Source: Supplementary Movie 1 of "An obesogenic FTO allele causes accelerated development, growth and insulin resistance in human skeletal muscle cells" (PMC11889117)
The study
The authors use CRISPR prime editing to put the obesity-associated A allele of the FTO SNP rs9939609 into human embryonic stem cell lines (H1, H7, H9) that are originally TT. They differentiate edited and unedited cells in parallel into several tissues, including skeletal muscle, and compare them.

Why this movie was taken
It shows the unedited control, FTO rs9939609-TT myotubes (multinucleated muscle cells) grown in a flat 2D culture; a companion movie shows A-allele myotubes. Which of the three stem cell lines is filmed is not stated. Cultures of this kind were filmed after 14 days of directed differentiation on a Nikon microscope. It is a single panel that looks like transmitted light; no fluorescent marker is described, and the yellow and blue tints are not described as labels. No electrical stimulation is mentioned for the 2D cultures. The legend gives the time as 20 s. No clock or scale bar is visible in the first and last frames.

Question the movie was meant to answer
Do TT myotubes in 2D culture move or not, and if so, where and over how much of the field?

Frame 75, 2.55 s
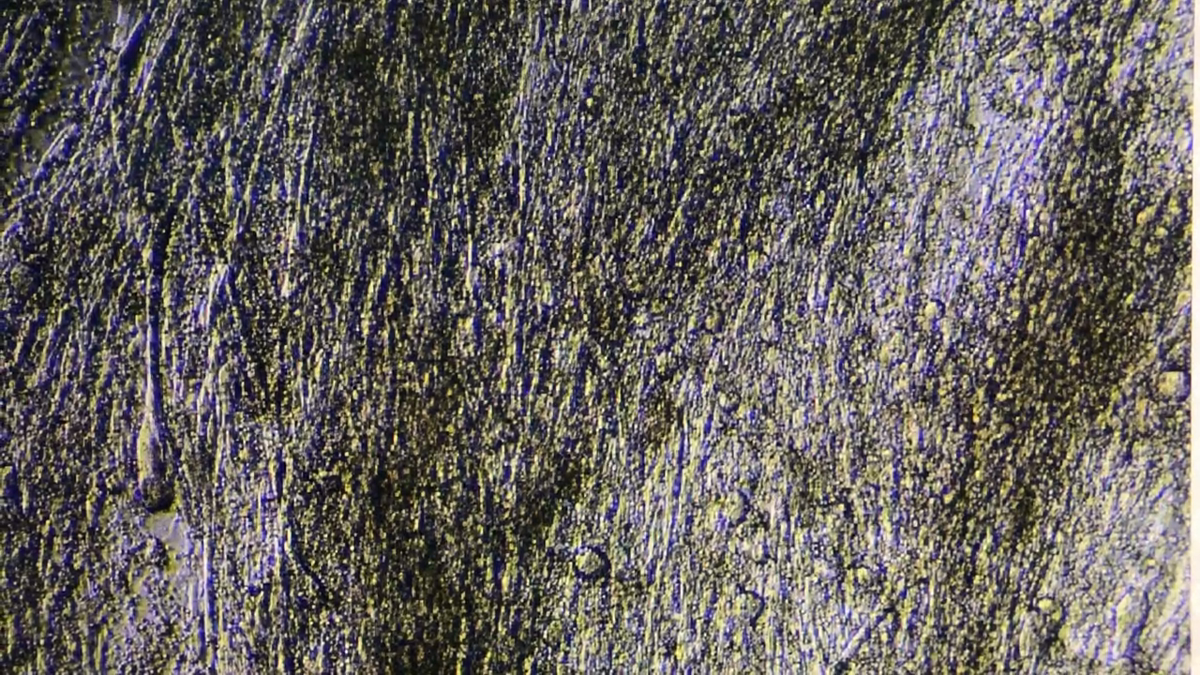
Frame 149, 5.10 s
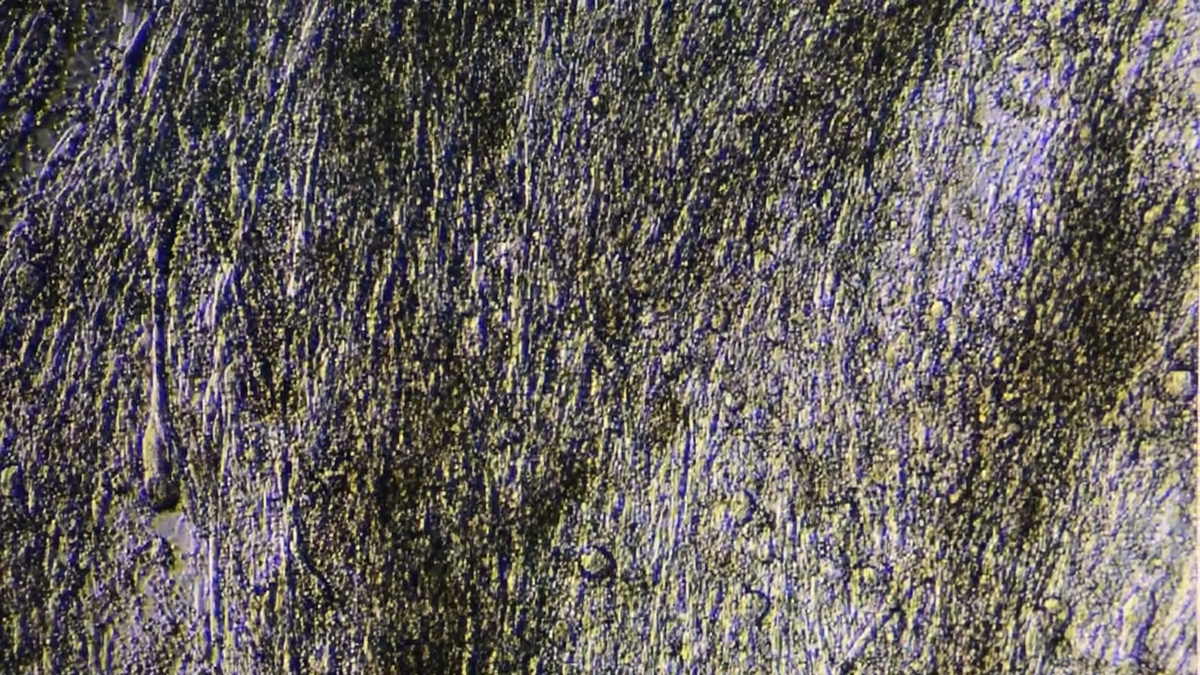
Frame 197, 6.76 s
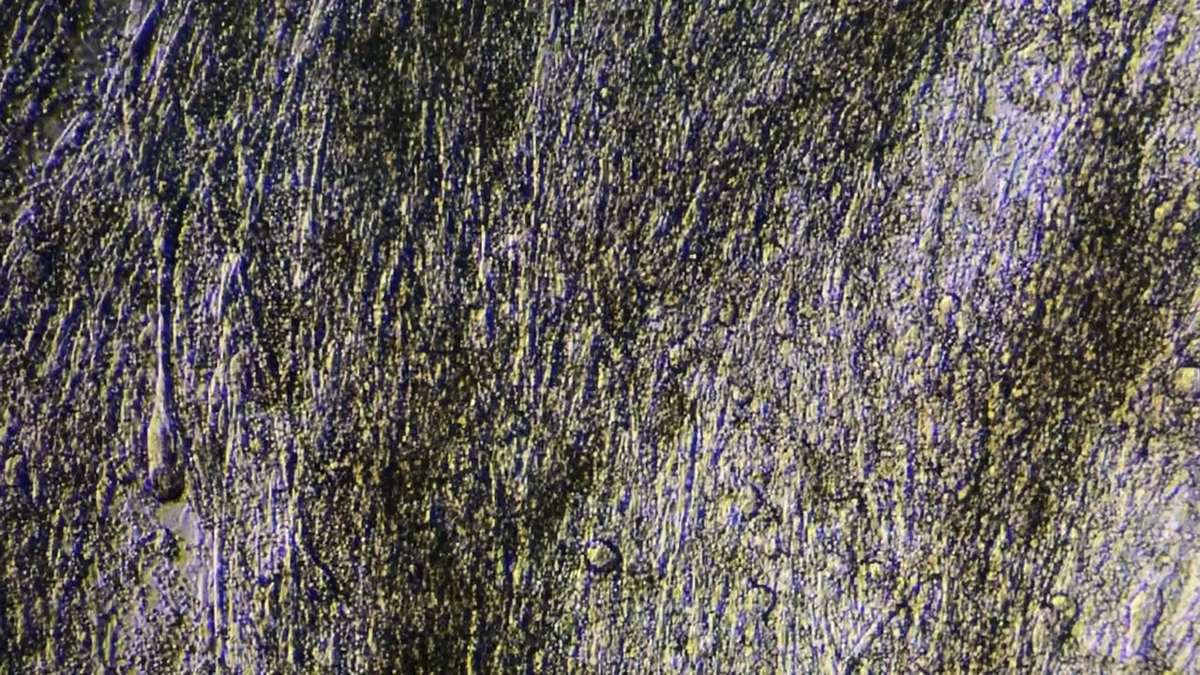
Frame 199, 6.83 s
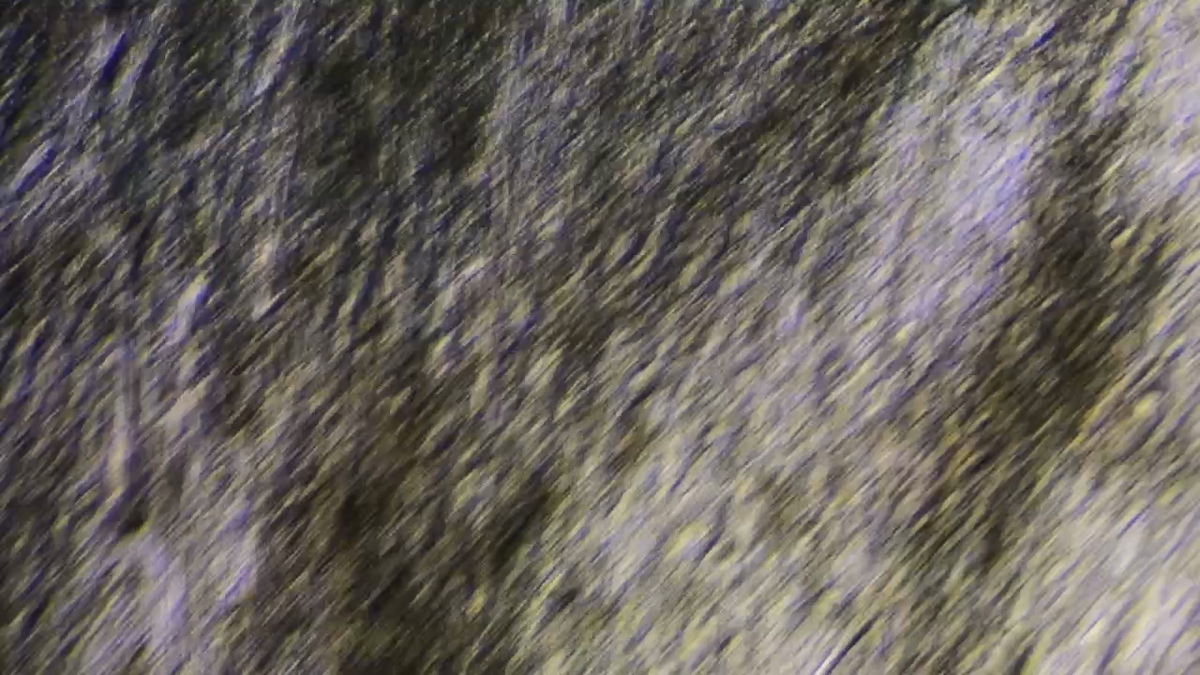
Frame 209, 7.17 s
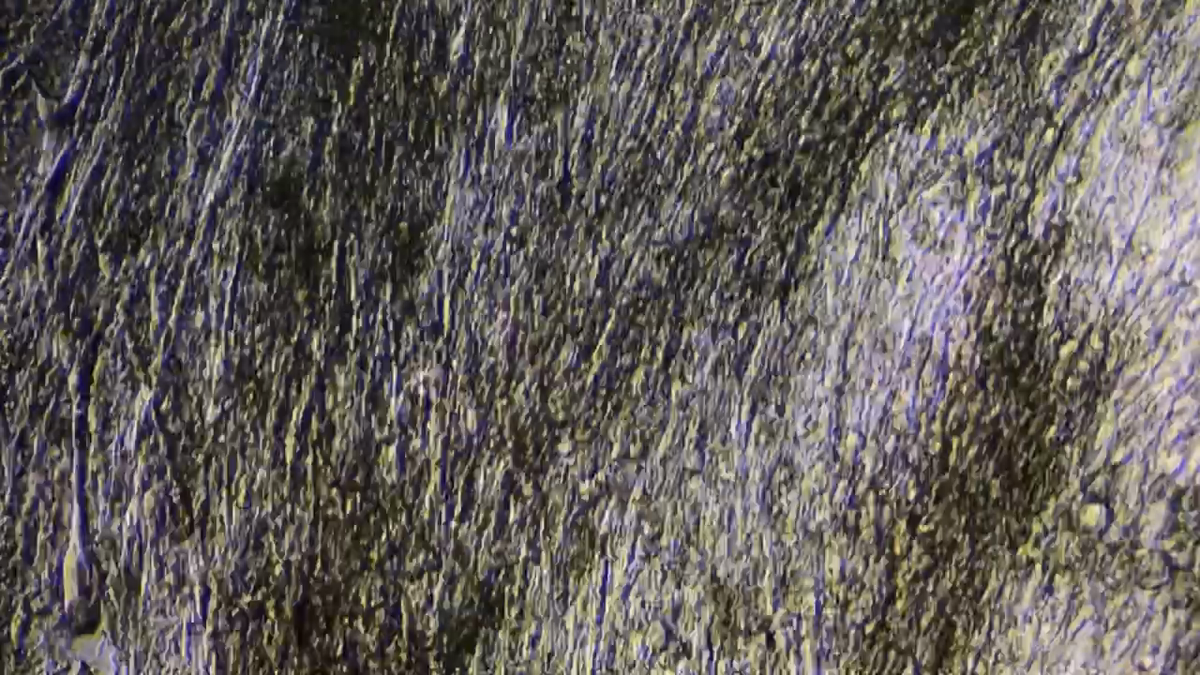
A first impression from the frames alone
Unedited TT control is not motionless: it has a regular, small, local contractile rhythm that visual scoring could miss. The strand twitches throughout the clear parts of the film, yet excursions are at most about 0.4% of field width and smaller than the view drift. The notes describe the companion A-allele movie as a broad bundle contracting at about 0.4, 8.2 and 18.9 s. The visible difference may thus lie in how much tissue is recruited and how far it moves, not in whether excitation-contraction coupling exists; the TT strand even fires more often. This would favour recruitment, coupling, muscle mass or force over absence of firing as the property to test (inference from one film of each).

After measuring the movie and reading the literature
Unedited muscle culture twitches in one strand
In the one film of unedited human muscle cells, a narrow strand twitches steadily about once a second while almost all of the sheet stays still, which fits the small non-zero contracting area the paper already plots for unedited cells.

What cannot be tested comes first. There is one 2D film per genotype, with no calcium, voltage, force or cell-type signal, so no cause of the TT/A difference can be chosen from the movies.

What is seen: unedited TT myotubes do move, but little of the sheet does. One narrow strand beside the pale patch twitches through 13 cycles in the two clear sections, while no block outside the right-hand strip follows it by more than half a pixel. Intervals shorten from about 1.3 s to about 1.0 s, so the beat is regular but quickens. The largest excursion is 4.6 px, 0.39% of the width, below the drift of the view. In 12 of 13 cycles one direction is faster, as in a twitch. In the longer section the strand is uncorrelated with view motion (0.02); in the shorter one a weak correlation remains (0.17-0.24). Opposite motion of its two parts, a sign of local shortening, appears in one section of two and depends on correcting camera rotation. Of the first reader's other sites, one at the left has a probable weak 1.66 s rhythm in one section; another dips twice, and the mid-sheet one shows a single slow deflection.

The A-allele film differs strongly. With cubic correction its three large contractions move 72-82% of blocks above 1 px, against 0.6-0.9% in TT. TT moves more often, A moves further and wider. But a thick bundle drags its neighbours, so moved area is not recruited fibres, and rate differs as well as area.

The main point is already printed. Figure 2c plots contractile myotubes at about 4-5% in TT and 40% in A, and Methods define this by contractile area. The rhythm-locked TT area here, 4-5%, is close to that. So scoring did not miss TT motion, and amount of contracting tissue is the authors' own measure. The passages read omit rate, regularity and excursion. Lower fusion and lower contractile transcripts in TT are an ordinary reason for less contraction, though not tested here.

Such twitching is expected: stem-cell myotubes contract unaided by two weeks, and displacement and contracting fraction have been scored separately. A cardiac-like identity of the strand stays possible. A change from small steady twitches to rare grouped contractions is only a hypothesis; it needs drift-corrected tracking of replicate wells in all three lines.

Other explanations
1. Camera shake, rolling shutter, focus or compression: under 2% for the strand. For: constant view motion; correlation 0.17-0.24 in the short section. Against: 0.02 in the longer one, and no rhythm-locked block outside the right-hand strip.
2. Beating cardiac-like cells: about 10%. For: regular near-1 Hz beat. Against: long thin strand in an aligned sheet; MF20-positive elongated myotubes and skeletal troponin transcripts in other cultures of the study. Neither excludes it: MF20 also stains cardiac myosin (established knowledge), and cardiac markers were reported only for the cardiac differentiation.
3. Strand pulled passively by a contracting source outside the frame: about 10%. For: largest first-section motion lies at the frame edge; nearly all parts move the same way in the second section. Against: opposite motion of its parts in the first.
4. Nerve-driven twitching: low, untested.
5. TT/A difference due to field or cell line: not excludable from 1 film each. Plotted replicates argue against it for contracting area, not for rhythm.

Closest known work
Nearest: PMC11889117 (source, passages and figure opened). Same cultures; TT contracting area about 4-5% vs about 40% in A. Left over: rate, speeding up and excursion in one TT strand.
PMC8534131 (passages read): human iPSC myotubes with displacement (about 2 um) and fraction contracting (about 10%) scored separately in cultures without electrical training. Differs: motion recorded under 1 Hz pulses.
PMC5760720 (passages read): H9 and other hPSC myotubes contract spontaneously by 2 weeks in 2D, with spontaneous calcium transients. Differs: Pax7-induced; no beat rate in the passages read.
PMC11371365 (passages read): spontaneous contraction of primary human myotubes frequently seen only with IGF1. A lead only; the source reports IGF2 rise in A cells.
PMC4672046, PMC7712960: spontaneous contraction of human stem-cell myotubes, no matching rate found. PMC5095645: aneural rat myotubes fire spontaneously. Passages read only.

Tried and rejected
Frame differences failed because view motion dominates. Field offset across the stage move failed from an edge artefact; the strand was matched across it by eye. Thresholded TT area depends on correction: 2.5-3.3% cubic, 3-8% affine. Shift-only correction removes the opposite-end motion. My first reading that every extra site was irregular was wrong: (176,208) has a weak 1.66 s rhythm in the second section. Several first-section blocks outside the strand also had weak repeats near the strand's own 1.3 s, autocorrelation 0.44-0.56, but none reached 0.5 px locked amplitude. The tracker finds large contractions in Movie 2, so stillness in Movie 1 is not blindness. The searches found no beat-rate study of FTO-edited myotubes.

